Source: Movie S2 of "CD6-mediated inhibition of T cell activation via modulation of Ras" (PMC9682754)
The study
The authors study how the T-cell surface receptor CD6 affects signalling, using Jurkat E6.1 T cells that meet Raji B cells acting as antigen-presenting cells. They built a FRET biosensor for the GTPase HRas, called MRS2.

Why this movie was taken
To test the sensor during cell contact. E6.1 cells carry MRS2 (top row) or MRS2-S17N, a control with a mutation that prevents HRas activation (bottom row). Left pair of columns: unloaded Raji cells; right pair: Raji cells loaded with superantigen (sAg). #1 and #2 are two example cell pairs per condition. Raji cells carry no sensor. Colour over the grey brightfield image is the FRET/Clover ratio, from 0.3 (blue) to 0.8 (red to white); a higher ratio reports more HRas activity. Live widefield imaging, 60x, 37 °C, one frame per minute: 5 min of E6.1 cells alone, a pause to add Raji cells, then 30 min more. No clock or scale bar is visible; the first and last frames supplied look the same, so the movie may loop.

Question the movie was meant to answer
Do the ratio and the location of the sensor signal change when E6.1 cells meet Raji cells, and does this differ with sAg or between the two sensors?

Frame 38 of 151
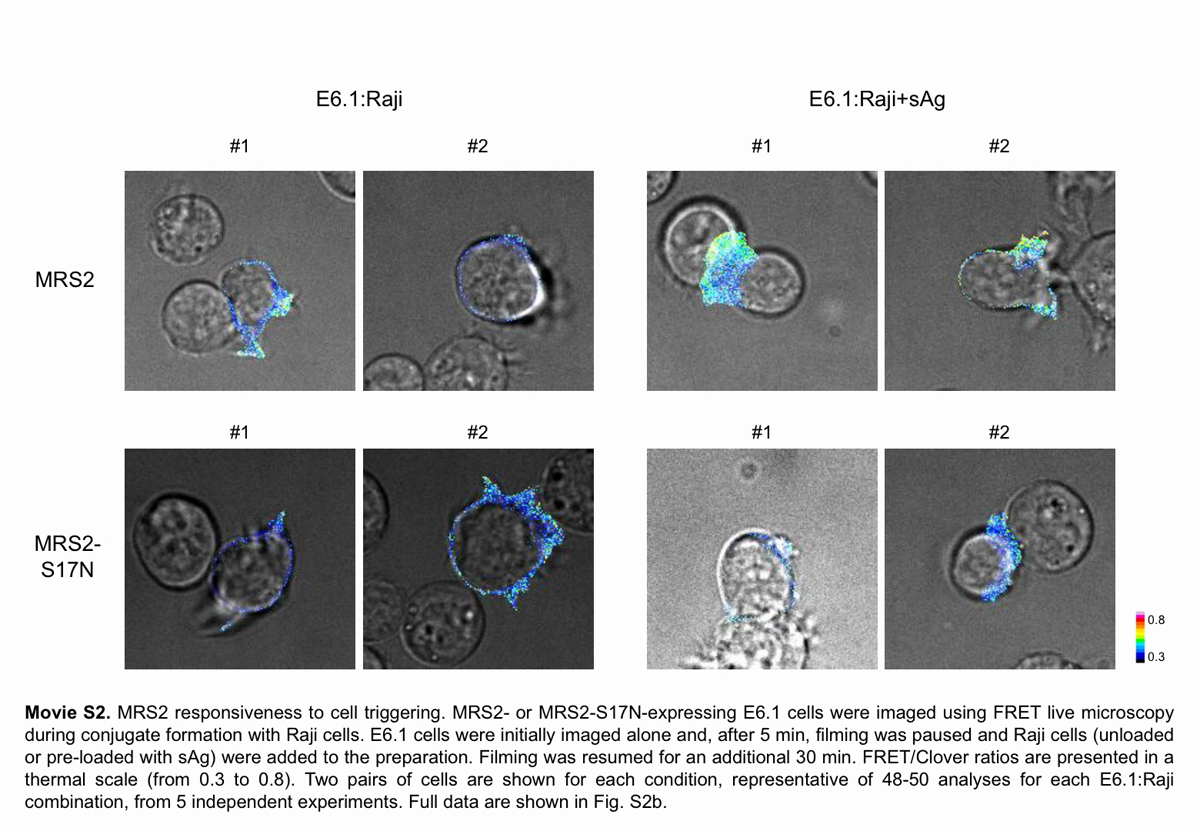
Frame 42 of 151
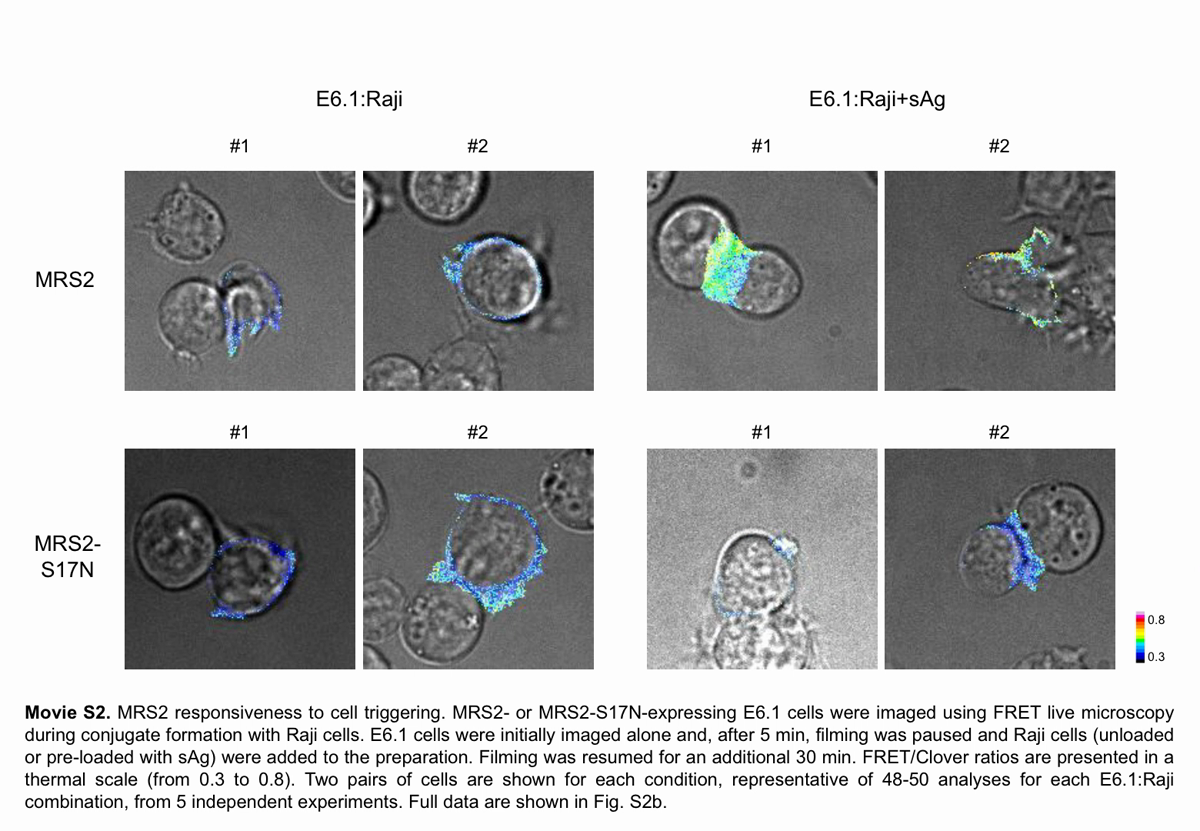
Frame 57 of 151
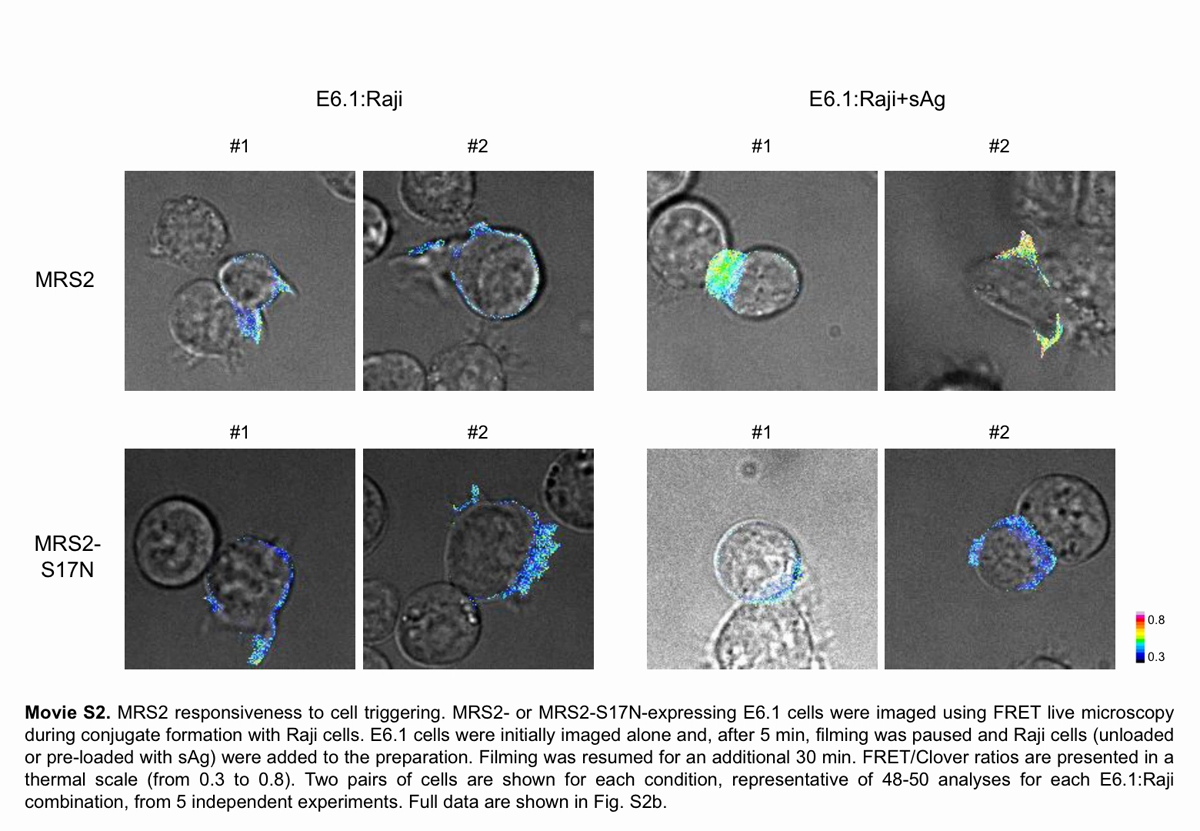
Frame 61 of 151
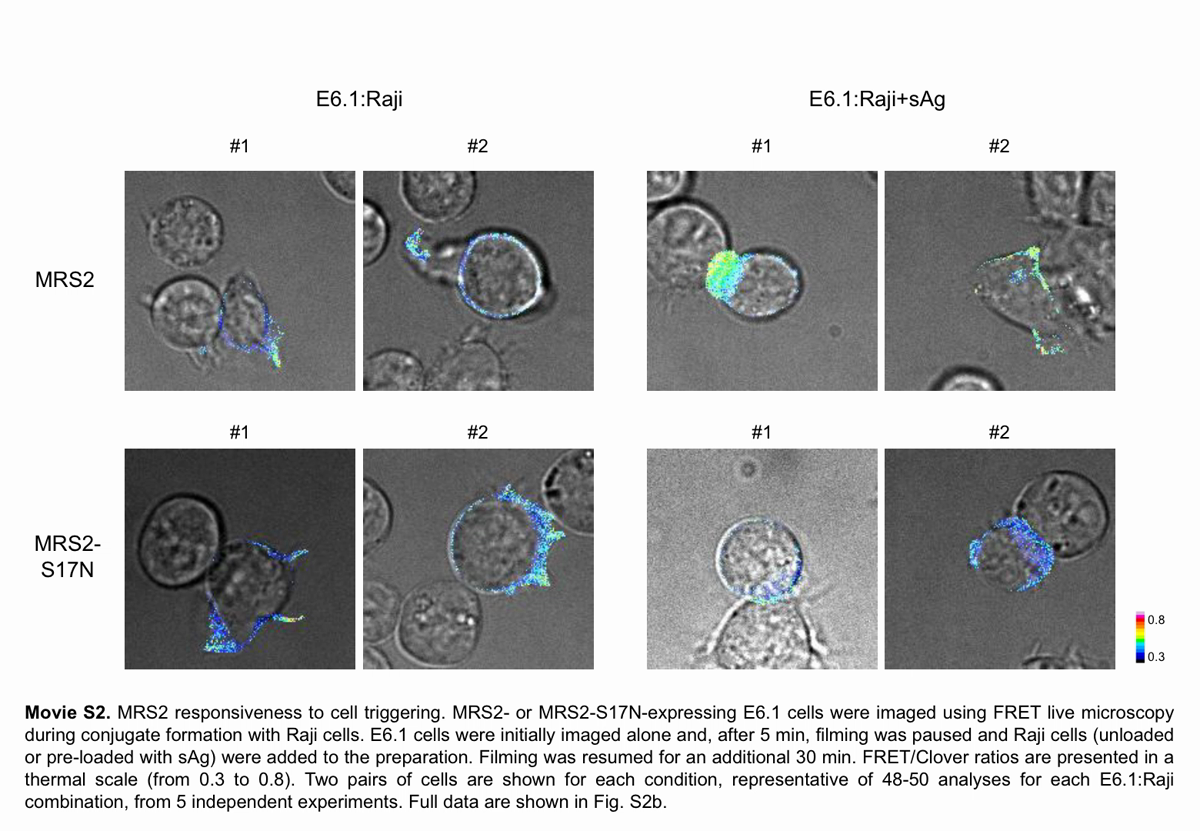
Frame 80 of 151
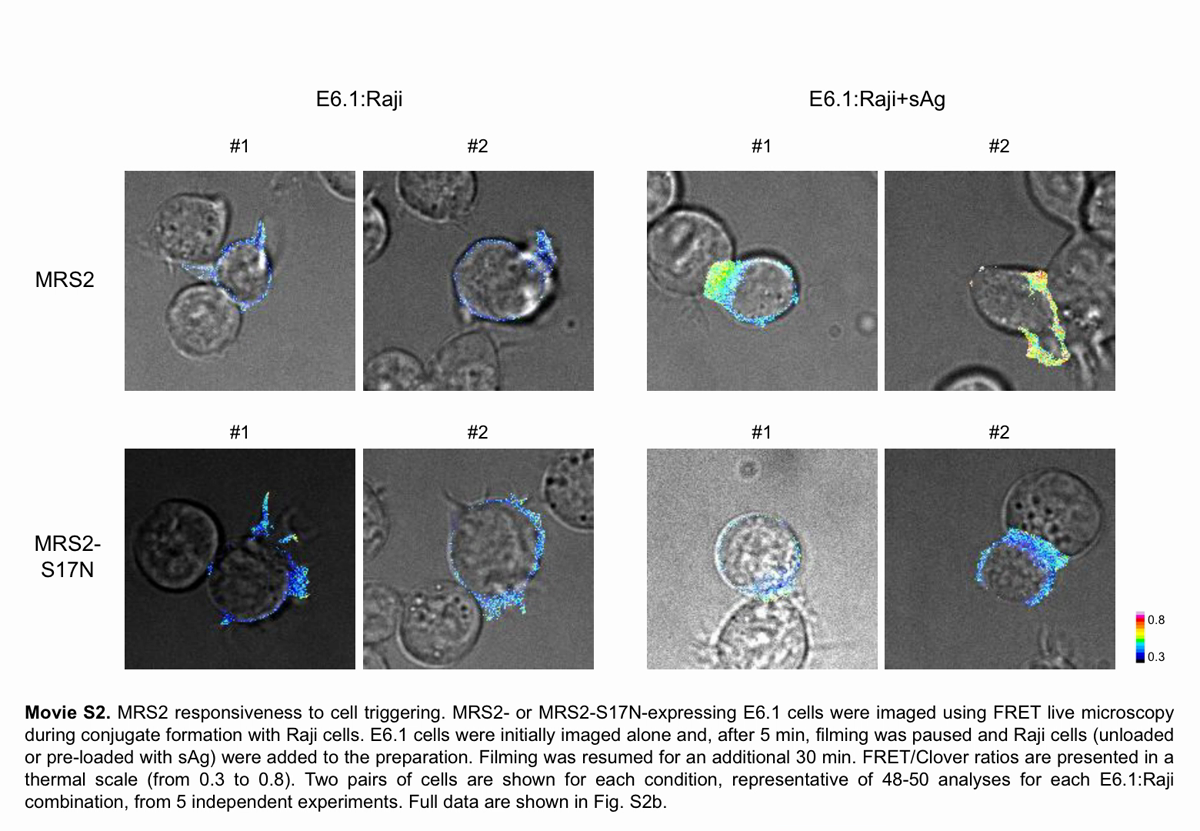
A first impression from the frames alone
A sensor-rich membrane patch appears to travel around the T cell flank into the superantigen contact. Seen: after the Raji cell attaches below, the main sensor-bearing bump sits on the upper flank (frames 38-44). It lies lower on the same flank at frames 47-55, beside the contact at frames 57-61, and as a broad patch at the contact by frames 79-80. The ordered positions look like movement along the surface rather than loss in one place and growth in another. Inference: cortical flow could carry folded membrane and HRas to the synapse, or the T cell could roll on its partner. It happens with the sensor that cannot be activated, so the sensor's own GTP loading is not needed.

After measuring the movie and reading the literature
T cell rear bump shifts into its contact
In one of twelve filmed T cells touching an antigen-loaded partner, a sensor-bearing bump on the far side clearly shifted down one flank over about five minutes, shrank, and ended in the contact, where a separate sensor patch had already started to form.

A T cell that meets an antigen-bearing partner must turn a migrating shape into a synapse, and its rear protrusion, the uropod, is withdrawn. The first reader saw a sensor-rich patch travel around the flank of one MRS2-S17N cell into its contact with a superantigen-loaded Raji cell.

What speaks against generality comes first. Across the 12 superantigen cells of Movies S2 and S3, clear sideways travel occurs in 1, with 1 ambiguous; a distal protrusion that fades as the contact patch grows is clear in 3. The test that would separate rolling from surface movement fails at frames 42-46, the largest early step. An unstimulated cell gives a 120 degree run of patch positions, so the angular path alone is not above chance.

The positions are nevertheless real. Over about five minutes the bump sits at 42, 50 and 68 degrees from the top in frames 38, 42 and 46 and joins the contact signal by frame 54; its trailing edge moves one way from 33 to 96 degrees over frames 42-65. The same knob is visible in brightfield, so it is a physical protrusion, and it shrinks as it moves. A separate sensor patch already lies at the contact while the bump is on the flank, and coloured area, which depends on a display mask, more than doubles when they join. Growth at the contact and loss on the flank therefore overlap with the movement.

After frame 50 internal texture turns little, also with the static background pattern removed, so late rolling is disfavoured.

In Movie S3, two S17N cells with wild-type CD6 have a large cap opposite the contact that fades over about six to eight minutes as the contact patch grows. One cap stays at its pole; the other shifts with a moving cell body, uncorrected. The simplest account for these three cells is withdrawal of a uropod-like protrusion beside separate synaptic accumulation. That is inference: no uropod, actin or membrane marker was imaged, and dependence on superantigen was not counted.

The paper reports that both sensors accumulate at the synapse; Fig. 4a shows a distal cap at 8 min that is gone at 16 min, and Fig. S2 plots only ratios. Uropod rounding about four minutes after target contact is published, as is movement of PIP5K gamma-90 from distal pole to interface. What is left as new is one cell's sideways path. Faster imaging with a membrane dye and photoconversion of the bump would separate sliding from withdrawal.

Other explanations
1. Cortical flow slides the bump along the flank into the synapse, about 0.2. For: ordered positions, one-way trailing edge, brightfield identity at 38-50. Against: 1 of 12 cells, contact patch predates arrival, bump shrinks on the way, one-minute sampling. 2. The T cell rolls on its partner, about 0.15. Texture matching gives 3, 0, -6, 9 deg clockwise for frames 50-54, 54-57, 57-61, 61-65, unchanged after removing the static background pattern; synthetic turns of 10, 20, 40 deg were recovered as 9, 21, 39. This speaks against rolling after frame 50. Frames 42-46, the largest early knob step, stay unmeasured: peak 0.38-0.40 against 0.25-0.40 for unrelated frames; pairs 38-46, 42-50, 38-50 and 46-54 are no better (0.29-0.34), and 46-50 is barely above (0.42-0.44). So rolling at 42-50 is not excluded, and the nucleus could stay still while the cortex turns. The left contact edge goes from about 220 deg to the bottom by frame 54, opposite to a rigid clockwise turn, but a lamella retracting would look the same. 3. Chance sequence of protrusions, about 0.15. An unstimulated S17N cell gives a 120 deg monotone run of the patch peak in 4 steps, by protrusions re-forming, and 4 of 4 unstimulated cells give runs of 70-120 deg, so the angular path is not above chance. The persistent brightfield knob is the only argument against.

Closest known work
Nearest: PMC4448150 (opened): CTL uropod rounds up into the cell body in 243 +/- 91 s (n=15) after target contact; same event and timescale. It reports actin structures flowing from synapse to rear, opposite to the proposed carriage. Differs: CTLs, actin, no Ras and no sideways path in the passages read. PMC3214035 (opened): T cells retract the uropod on APC contact (9 +/- 3% still with one at 2 min), and PIP5K gamma-90 is first at the distal pole, then a substantial portion moves to the interface; different protein, route not stated in the passages read. PMC4312978 (opened): centrosome moves from uropod to synapse; internal, not membrane. PMC4549951 (opened): T cell shape changes on DC contact; lists Wulfing and Davis 1998 on receptor/cytoskeletal movement, which I did not open. PMC2065899 (abstract only): H-Ras transfer between cells. Left as new: one cell in which a bump carrying an HRas sensor shifts sideways while it is absorbed.

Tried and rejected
Whole-cell rotation by polar texture matching: works on synthetic turns, uninformative for frames 42-46 even with static pattern removed or frames skipped. Background correlation up to 0.58 in one area raised a worry of bias to zero; median subtraction did not change the later values. Peak-angle runs as a test of directed travel: rejected, unstimulated cells give 70-120 deg. Repeat of travel in Movie S3 CD6-delta-cyt MRS2 #1: left-flank signal fades while contact signal grows, lower rim coloured between; ambiguous. S2 S17N sAg #2 has a small patch away from the contact at 57-65, too weak to count; MRS2 sAg #1 has a lower-rim band at 23 gone at 27, one step, unresolved. Circle fits fail for some S3 cells. The first rotation script printed nothing.

